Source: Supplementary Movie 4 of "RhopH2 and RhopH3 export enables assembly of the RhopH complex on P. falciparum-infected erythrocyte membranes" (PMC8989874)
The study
The authors tag RhopH proteins at their own genes and follow them through the parasite's blood-stage cycle in human red blood cells (erythrocytes). RhopH proteins are made before merozoites, the invasive form, are released, and are carried in rhoptries, organelles that discharge during invasion. They are later needed for nutrient uptake by the infected cell. The authors ask where each one goes.

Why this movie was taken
It follows RhopH3 in live merozoites among human erythrocytes, by lattice light-sheet microscopy; a companion movie does the same for RhopH2. Single panel, no drug treatment mentioned. Green: RhopH3 tagged with mNeonGreen. Cyan: parasites, stained with MitoTracker Deep Red. Magenta: red blood cells, stained with the membrane dye Di-4-ANEPPDHQ. The imaging chamber was set to 36 °C. Scale bar 2 µm. 65 frames; the frame interval is not stated and no clock is visible in the frames checked.

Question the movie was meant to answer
Where is RhopH3 in the merozoite, and does its distribution change as a merozoite interacts with and enters a red blood cell?

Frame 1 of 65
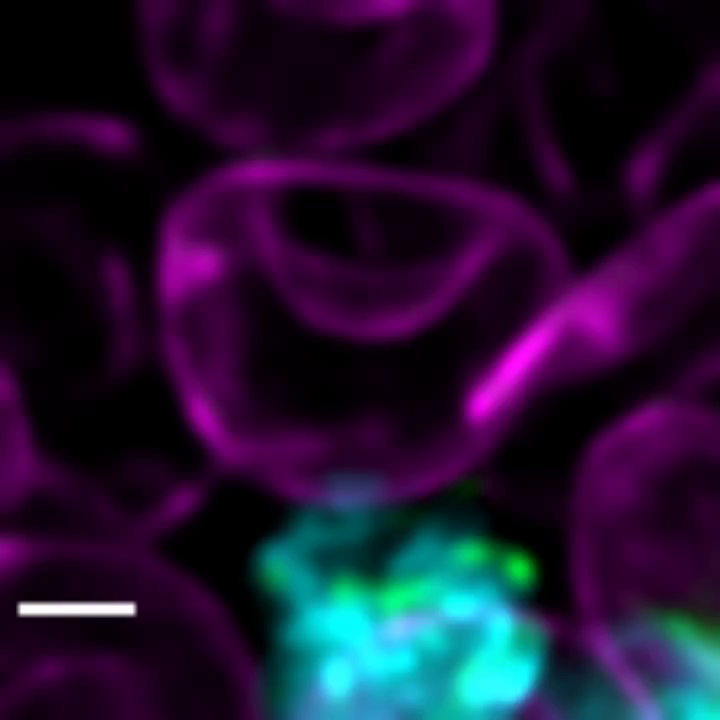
Merozoites, the parasite's invasive form, have to enter a new erythrocyte soon after they leave the old one. Each carries a pair of club-shaped rhoptries at its apical end. In known invasions the merozoite attaches, turns its apex to the membrane, and discharges the rhoptries as it pushes through a tight junction into a vacuole made largely from host membrane (PMC8206130). RhopH3 travels in the rhoptry bulb and later serves nutrient uptake at the infected cell's surface, so the movie asks whether it stays in the merozoite, spreads around it, or reaches the host membrane during entry.

Here a crowded group of MitoTracker-stained parasites lies against an erythrocyte, probably merozoites still packed in a mature schizont, though one that had just ruptured could look the same in a single frame. RhopH3-mNeonGreen sits in compact spots about half a micrometre across beside the parasite bodies, as expected for protein still packed in rhoptries. Parasite signal faintly overlaps the erythrocyte's near edge, but one frame cannot separate contact from overlap in depth. That erythrocyte keeps a smooth outline and its central dimple, with no clear inward pocket and no distinct RhopH3 along its membrane, so I see no evidence that entry has begun.

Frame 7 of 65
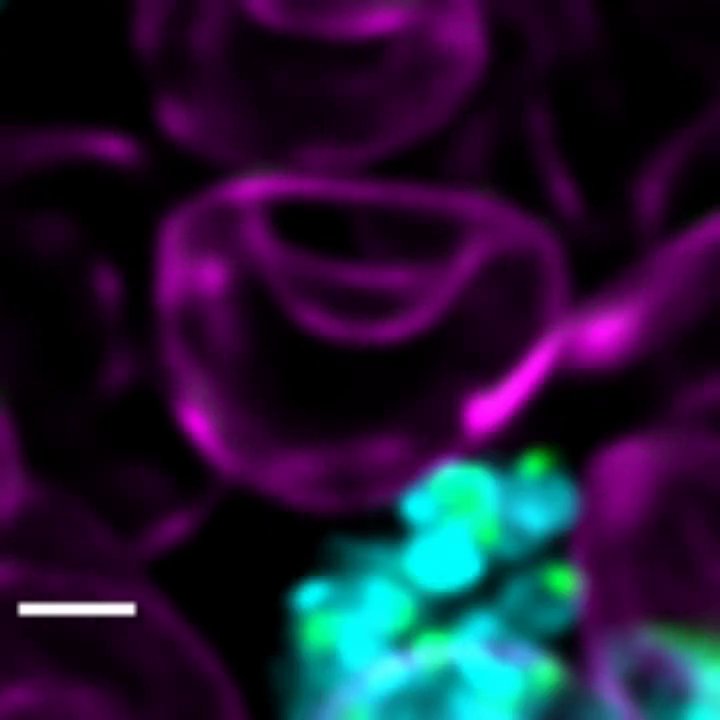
The schizont most likely ruptured at the end of this interval. Its merozoites stayed packed together with only small shifts until frame 6, then by frame 7 had burst apart into separate rounded bodies just over 1 µm across, several now lying between two erythrocytes. The faint parasite overlap with the erythrocyte's edge has gone with the dispersal, so it was not lasting attachment.

Such an abrupt change fits known egress, in which proteases weaken the vacuole and host-cell membranes and the erythrocyte membrane opens and curls back, expelling the parasites. Neither the proteases nor the membrane opening is resolved here.

RhopH3 remains in compact spots, several at one edge of a merozoite, as expected for apical rhoptries. Egress has therefore not visibly emptied them. The nearby erythrocyte shows no inward pocket and no RhopH3 on its membrane, so entry is not yet evident.

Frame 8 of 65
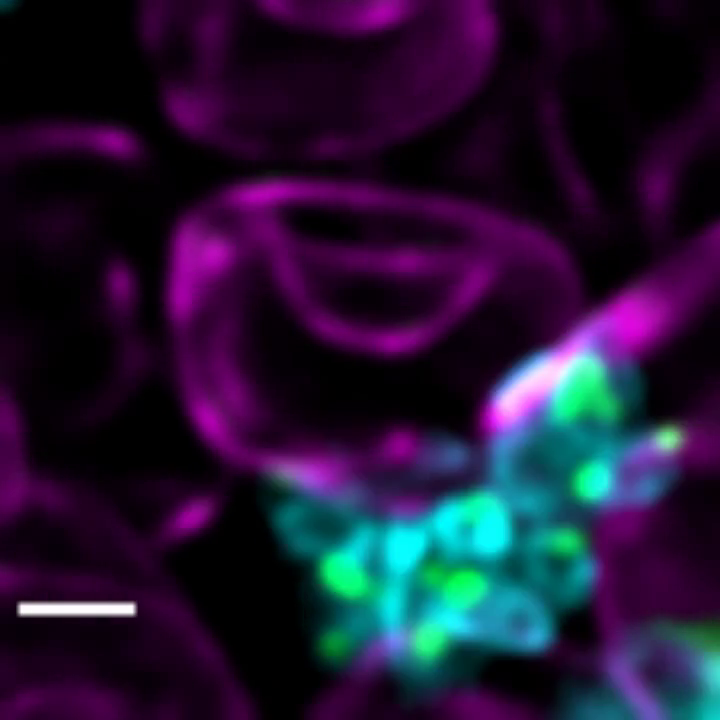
The newly released merozoites have spread along the neighbouring erythrocytes, so many now have a chance to attach. In one interval the cluster has fanned out beneath the central erythrocyte and up into the cleft beside the next cell, where parasite signal overlaps the brightly stained membrane. The speed suggests that expulsion from the schizont is still scattering them, since *Plasmodium* merozoites have no flagella, though brief gliding could contribute.

The central erythrocyte's lower edge, smoothly rounded before, is now flattened and uneven where parasites touch it. Merozoites are known to deform host membrane early in attachment, but crowding or impact could do the same, and I see no pocket enclosing a merozoite.

RhopH3 remains in compact spots. The largest, about 1 µm wide and beside the cleft membrane, could be both rhoptries of one merozoite or spots from overlapping merozoites. No continuous RhopH3 appears along erythrocyte membrane, so contact alone has not visibly released it.

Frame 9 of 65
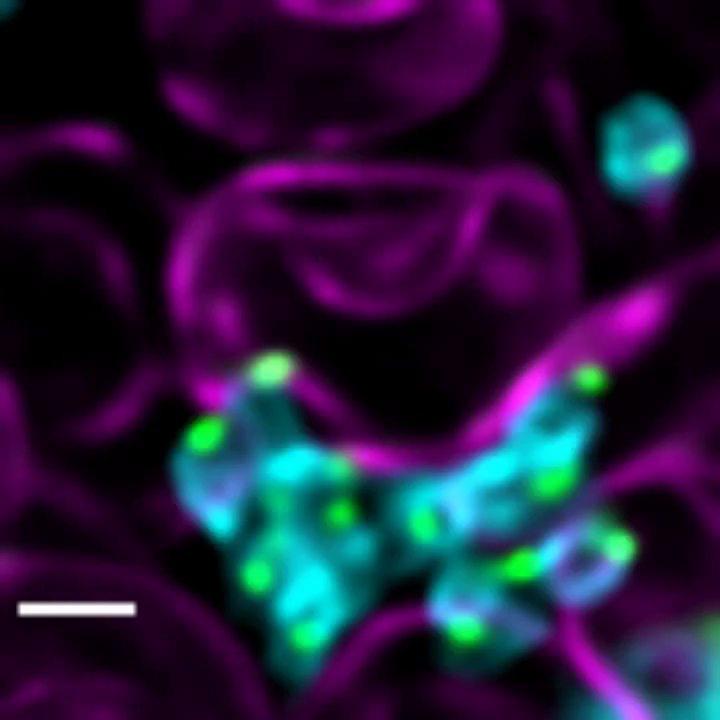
At least one merozoite now appears to be engaging the central erythrocyte apex-first. At that cell's lower flank, a RhopH3 spot caps the merozoite's leading end at the peak of a new notch, with the membrane sloping away on both sides and the MitoTracker-stained body behind it, still outside. The membrane there has moved inward by roughly 1.5 µm, and the dimple has changed shape too. In known invasions, surface ligands binding host receptors, together with the parasite's actomyosin motor, produce such deformation before entry. That makes active attachment more likely than in frame 8, although crowding or tilting of the erythrocyte could contribute.

The spot overlaps membrane dye but remains compact, so RhopH3 is positioned for release without visibly spreading into the host membrane. A notch is not yet an enclosing vacuole.

Other merozoites have separated further, making single spots at their edges easier to see. One lies alone several micrometres away, probably dispersed from this group, though its path was not captured.

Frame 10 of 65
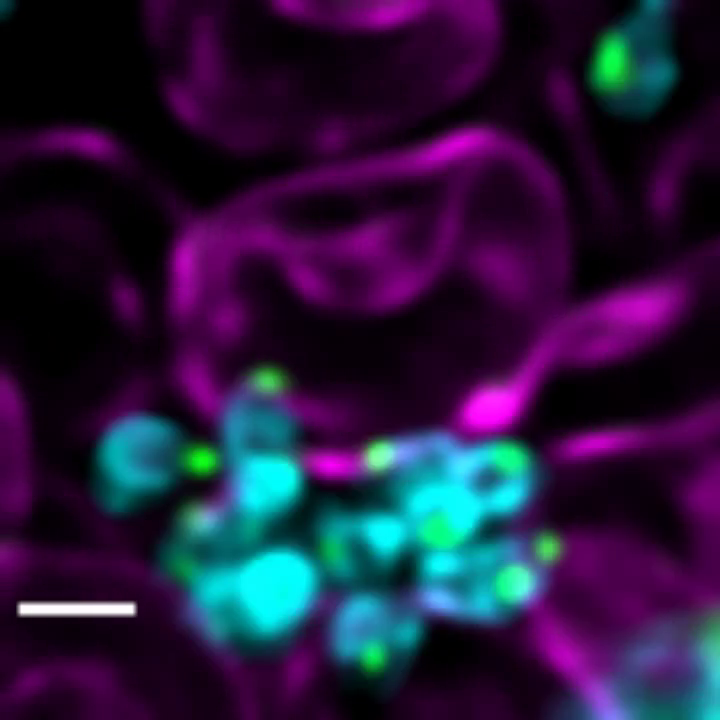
The merozoite at the central erythrocyte's notch is holding its apex-first contact but has not visibly gone deeper. Its RhopH3 spot still caps the end pointing into the host cell and the body trails outside, so it remains at the attachment and deformation stage.

A second merozoite may now be engaging the same cell, with a compact RhopH3 spot meeting the lower membrane end-on. Around these contacts the erythrocyte is deforming more widely: its upper rim has tilted, its dimple has changed, and membrane near the cleft has gathered into a dense knob joined to the neighbouring cell's edge by a narrow neck. Parasite adhesion and actomyosin pulling could do this, though a fold seen edge-on or jostling could too.

Merozoites away from the notch are still moving and probably turning. The isolated one has shifted over 1 µm, with RhopH3 now on a different side. RhopH3 remains punctate, with no visible spread along host membrane, so deformation appears to precede any detectable release.

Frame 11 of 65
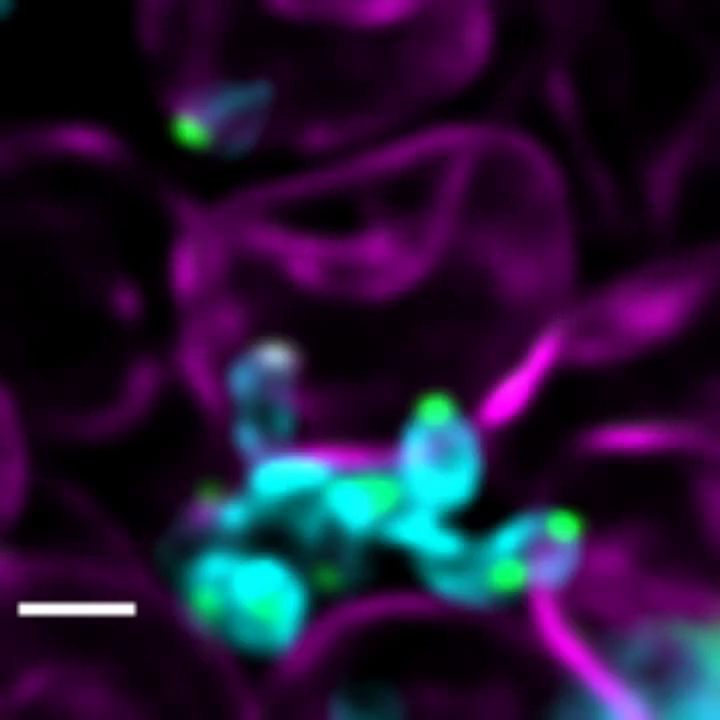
The merozoite at the notch is now pressing deeper into the central erythrocyte, which makes early entry more plausible. Its RhopH3 tip has advanced about half a micrometre, and its body has become longer and narrower, as expected of an actomyosin-driven parasite squeezing inward. The tip now overlaps stronger membrane dye, and some dye tints the body. Host membrane could be gathering at the apex and beginning to wrap the parasite, but overlap in depth could look the same, and no closed vacuole is resolved.

A second merozoite nearer the cleft now points its RhopH3 spot into this erythrocyte. The end-on contact I noted in frame 10 is no longer at that site, so it either let go or reoriented into this one.

The cluster is thinning, and a merozoite has appeared beside the upper erythrocyte, its origin untraceable across this interval. RhopH3 stays compact in all of them, with no visible spread along host membrane even at the deepest contact.

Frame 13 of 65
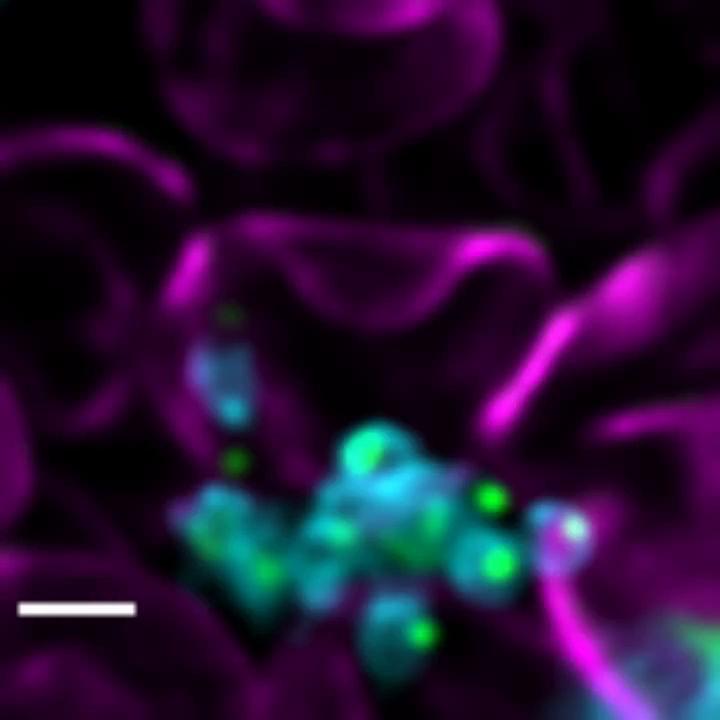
The merozoite at the notch now appears further engaged with the central erythrocyte, and its RhopH3 is changing for the first time. The bright apical spot fades sharply by frame 12 and stays faint ahead of the body in frame 13. That could be rhoptry discharge diluting RhopH3, but the tip leaving the focal plane would look the same, and no RhopH3 is evident along host membrane. Membrane flanks the body on both sides, as expected of a deepening invagination, yet no sealed vacuole is resolved. A separate RhopH3 spot behind it probably belongs to another merozoite.

The host is deforming strongly: its upper rim has dropped more than 1 µm and flattened over a bowl-shaped dimple, consistent with parasite pulling, or with the cell tilting. The merozoite nearer the cleft probably shifted sideways and turned, so its earlier apical alignment was not stable. Another holds its place at a neighbouring membrane edge, its compact RhopH3 spot now overlapping membrane dye, suggesting sustained attachment.

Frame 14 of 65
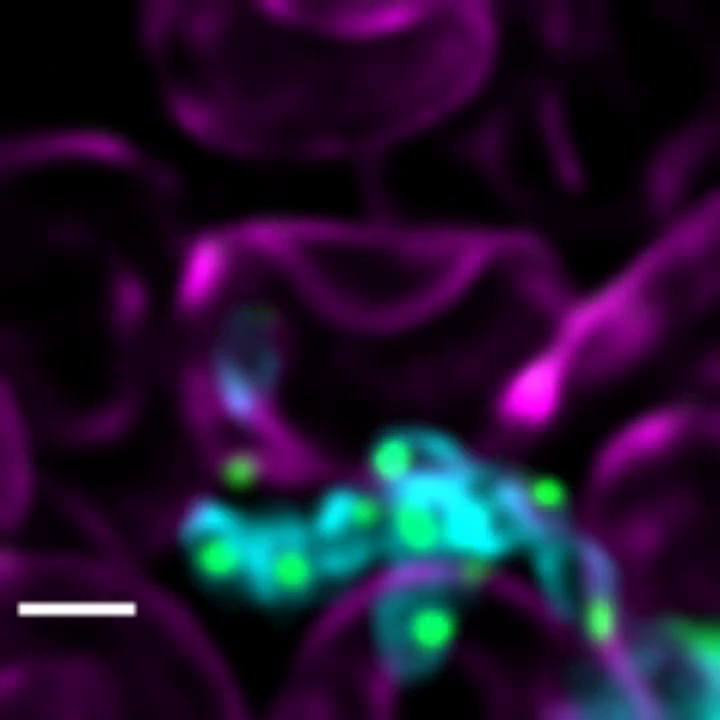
The merozoite at the notch is probably now most of the way into the central erythrocyte. Its body lies within the host outline and has shifted by about 0.4 µm, largely together with the host, so it has advanced little in this interval. The clearer change is that the membrane flanks have drawn together behind it, which fits an invagination narrowing at its entrance as the parasite passes through, although closure is not resolved. RhopH3 at its front remains a very faint but still compact spot for a third frame, so discharge and dilution are more plausible, but defocus remains possible because MitoTracker has dimmed too. The bright RhopH3 spot at the entrance stays outside, which supports its belonging to another merozoite.

Other merozoites are still shifting among the host cells. At the neighbouring membrane edge, RhopH3 now lies over 1 µm farther along, slightly elongated beside a stretched body. If this is the same merozoite, it slid rather than holding the fixed attachment I suggested. Another overlaps the lower erythrocyte, whose edge has shifted around it; its bright, compact RhopH3 gives no sign of discharge, so overlap in depth is likelier than entry.

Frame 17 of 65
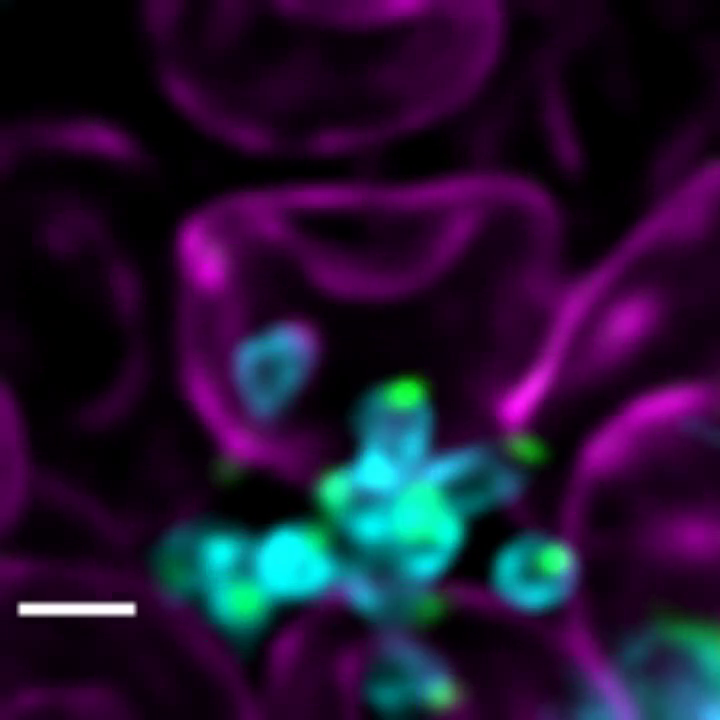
The merozoite in the central erythrocyte has probably completed most or all of its entry. Its body shortens by about 0.4 µm and now lies apart from the host edge, which runs past the old entrance without an obvious opening. The membrane may therefore have resealed behind it, though a thin connection would not be resolved. Membrane dye persists around the parasite and gathers at one end, probably marking the new vacuole. The host's upper rim has risen by over half a micrometre, consistent with relaxing after the parasite's pull.

RhopH3 has not disappeared all at once. A faint compact spot stays at the parasite's leading end in frames 15 and 16, at roughly a fifth to a third of its frame 11 signal, and is lost by frame 17 although MitoTracker has recovered. Partial rhoptry discharge with a small pool left behind fits this better than defocus alone, although focus probably changes how much of that pool is seen. No RhopH3 is distinguishable on the vacuole or host membrane. I was too confident that the entrance spot belonged to another merozoite: it has no visible parasite body and is fading, so its origin is unclear.

By frame 17, two elongated merozoites point bright RhopH3 tips toward the same erythrocyte. Another's spot faces a neighbouring cell. Their packed rhoptries contrast with the invader's, but entry is not shown.

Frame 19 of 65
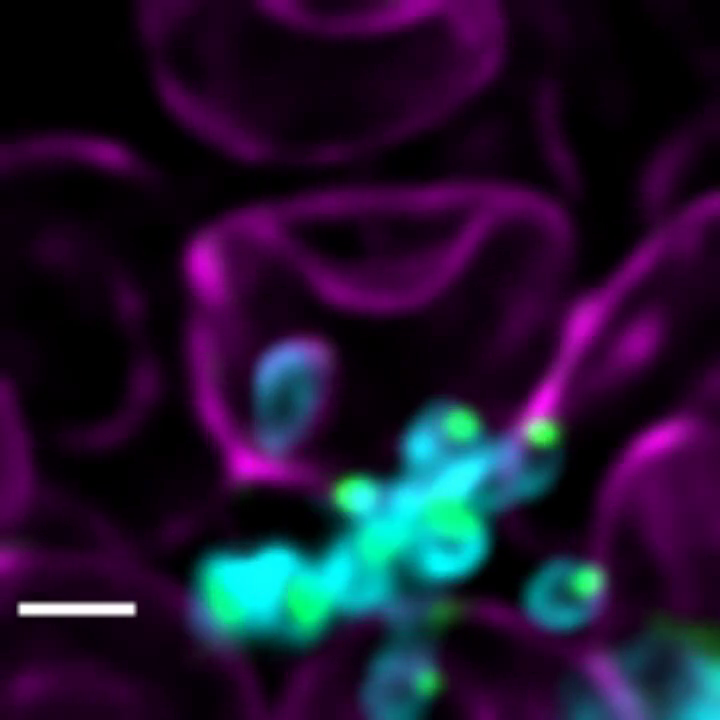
The invader remains inside the central erythrocyte, but its link to the surface may not be fully severed. Its body lengthens again to about 2 µm, and its tapering rear reaches toward the old entrance, where host membrane has gathered into a bright, pointed corner. A lingering membrane neck could explain this, though tilting or overlap in depth could too. Membrane dye now lines more of the parasite's front and side, strengthening the case for a vacuole. At its leading end RhopH3 is no more than a trace, hard to separate from the membrane dye there, and the faint spot at the entrance can no longer be picked out.

Outside, the merozoite that pointed deepest into the same cell has drawn back and rounded up with its RhopH3 spot intact, so its approach did not progress to entry. The one at the cleft now overlaps the membrane tip with its RhopH3. The rightmost merozoite has shifted together with the neighbouring cell's edge, apex still facing it, which suggests stable attachment without visible discharge.

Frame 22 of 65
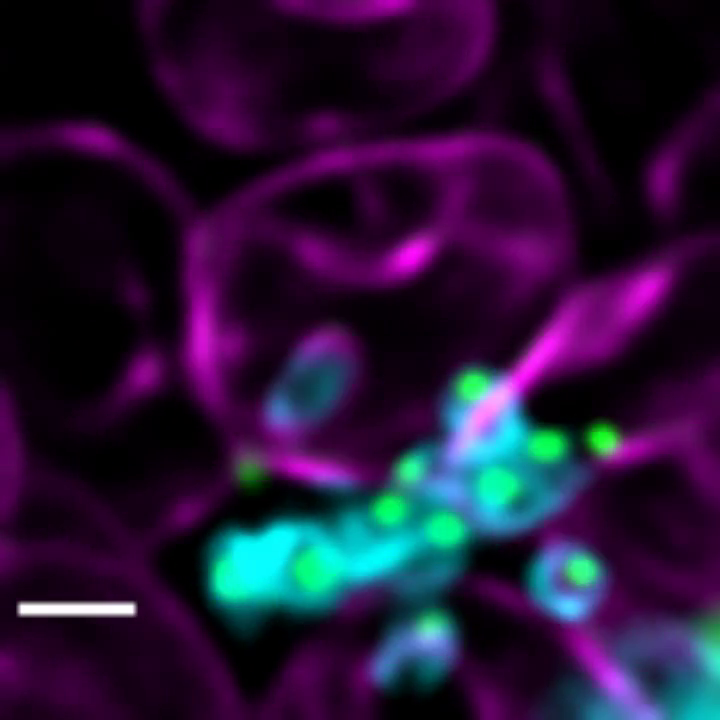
The invader stays inside the central erythrocyte while its host recovers shape. The upper rim, flat before, rises by up to about 1 µm and rounds out, mostly by frame 22, as expected if the cytoskeleton rebounds after entry. Neighbouring cells shift too, so tilting may contribute. The parasite briefly looks rounder and dimmer, then elongated again, which probably reflects turning through the focal plane. Membrane dye now lies at both its ends, supporting a surrounding vacuole, but its rear still points at the entrance and closure remains unproven.

A faint RhopH3 spot persists at the entrance corner in frames 20–22, so its disappearance in frame 19 was probably defocus. With no visible parasite body, it could be RhopH3 left there during entry or the tip of an out-of-plane merozoite. The invader still shows no compact RhopH3.

Outside, RhopH3 remains packed. The cleft membrane now extends over 1 µm across a merozoite, perhaps drawn out by adhesion or seen edge-on. The rightmost merozoite's RhopH3 has turned away from its neighbour's edge, weakening my claim of stable attachment.

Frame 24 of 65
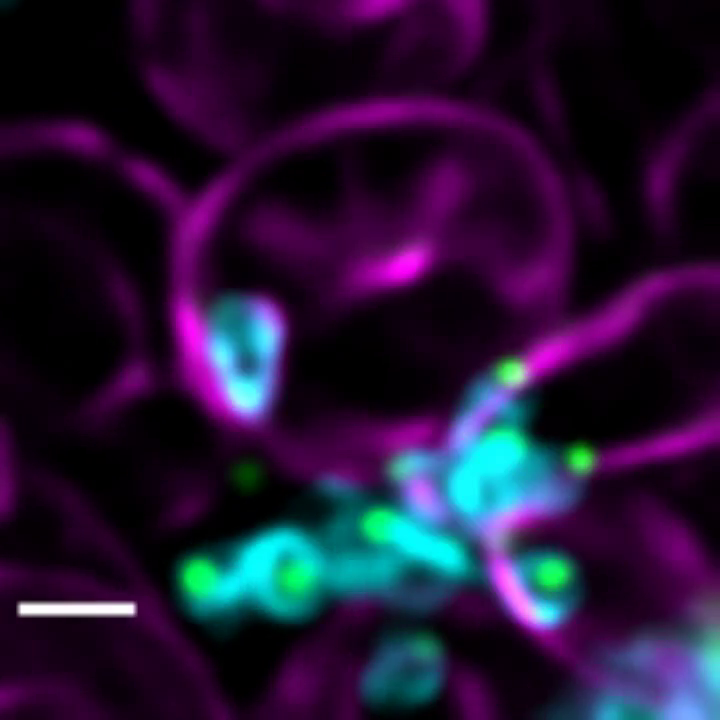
The invader has probably come free of its entry point, making a sealed vacuole more likely. By frame 23 its rear no longer meets the entrance corner. By frame 24 it has shifted by over 1 µm from its frame 22 position and turned to lie along the host's flank, with membrane dye along much of its outline. Twisting within the vacuole after entry has been seen in other *P. falciparum* invasions and may help the vacuole separate from the host membrane (PMC8206130), but closure is still unresolved here. The host keeps rounding, its upper rim up almost another micrometre and the pointed corner smoothed, consistent with tension easing, though tilting could contribute.

RhopH3 reappears in frame 23 as a faint compact spot at the parasite's leading end, about a third of its signal at early entry. The rhoptries were therefore probably not fully emptied, and part of the earlier loss was focus or orientation. The entrance spot stays put as the host edge retreats, so it is no longer visibly joined to that membrane, leaving shed material or an out-of-plane merozoite.

Outside, two merozoites place RhopH3 tips against the neighbouring cell's membrane edges. Host membrane now cups the rightmost merozoite's side opposite its compact RhopH3, suggesting lateral adhesion or folding, not apex-first entry.

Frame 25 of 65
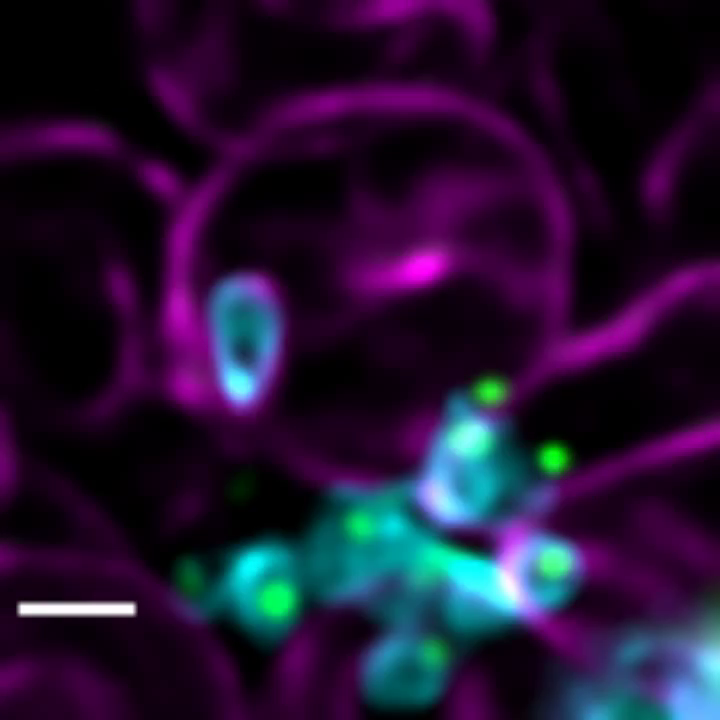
The invader now looks like a separate compartment inside its host. It has moved off the host's flank, opening a thin dark gap where the two touched in frame 24, and membrane dye follows most of its outline. A sealed vacuole is therefore more likely, although closure is still below what the frames resolve. Its body remains about 2.3 µm long without a compact RhopH3 spot. The faint spot outside dims further, so it is probably shed material dispersing or an out-of-plane merozoite.

The two merozoites at the neighbouring cell have lost their end-on contacts. Both RhopH3 tips shift about half a micrometre from the membrane edges they met but stay compact, so these were probably transient attachments without visible discharge. Turning or movement of the cluster could have pulled them away.

Membrane dye now surrounds more of the rightmost merozoite, yet its RhopH3 spot persists. Deeper cupping or overlap in depth is likelier than completed entry.

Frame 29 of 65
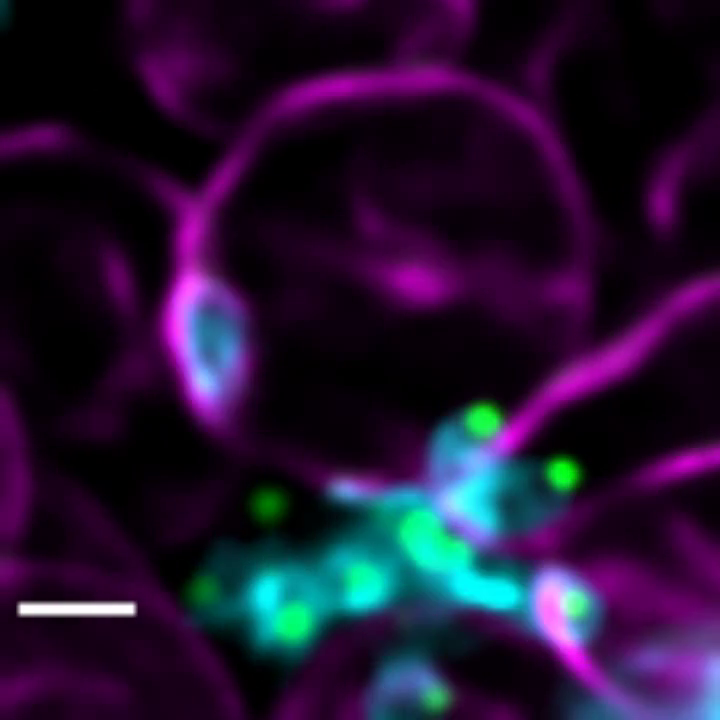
The invader has settled back against its host's flank, so the free space around it in frame 25 was brief. The gap closes by frame 26, and host membrane then follows the parasite's outer side, with brighter dye where the two meet. This probably combines vacuole and host membranes lying too close to resolve. It is consistent with an internalised parasite pressed against the surface, although a persistent connection remains possible. No compact RhopH3 returns, and none is visible along either membrane.

The faint RhopH3 spot outside recovers and shifts while staying compact. That counters my suggestion of dispersing material and favours rhoptries in an out-of-plane merozoite, though a shed particle remains possible.

At the cleft, a merozoite's RhopH3 tip meets the neighbouring membrane again by frame 26 and stays beside it, suggesting renewed or continuing adhesion without discharge. Membrane repeatedly overlaps the rightmost merozoite but lies clearly to one side in frame 28, supporting lateral contact over entry. A longer RhopH3 patch in the cluster probably comes from overlapping merozoites.

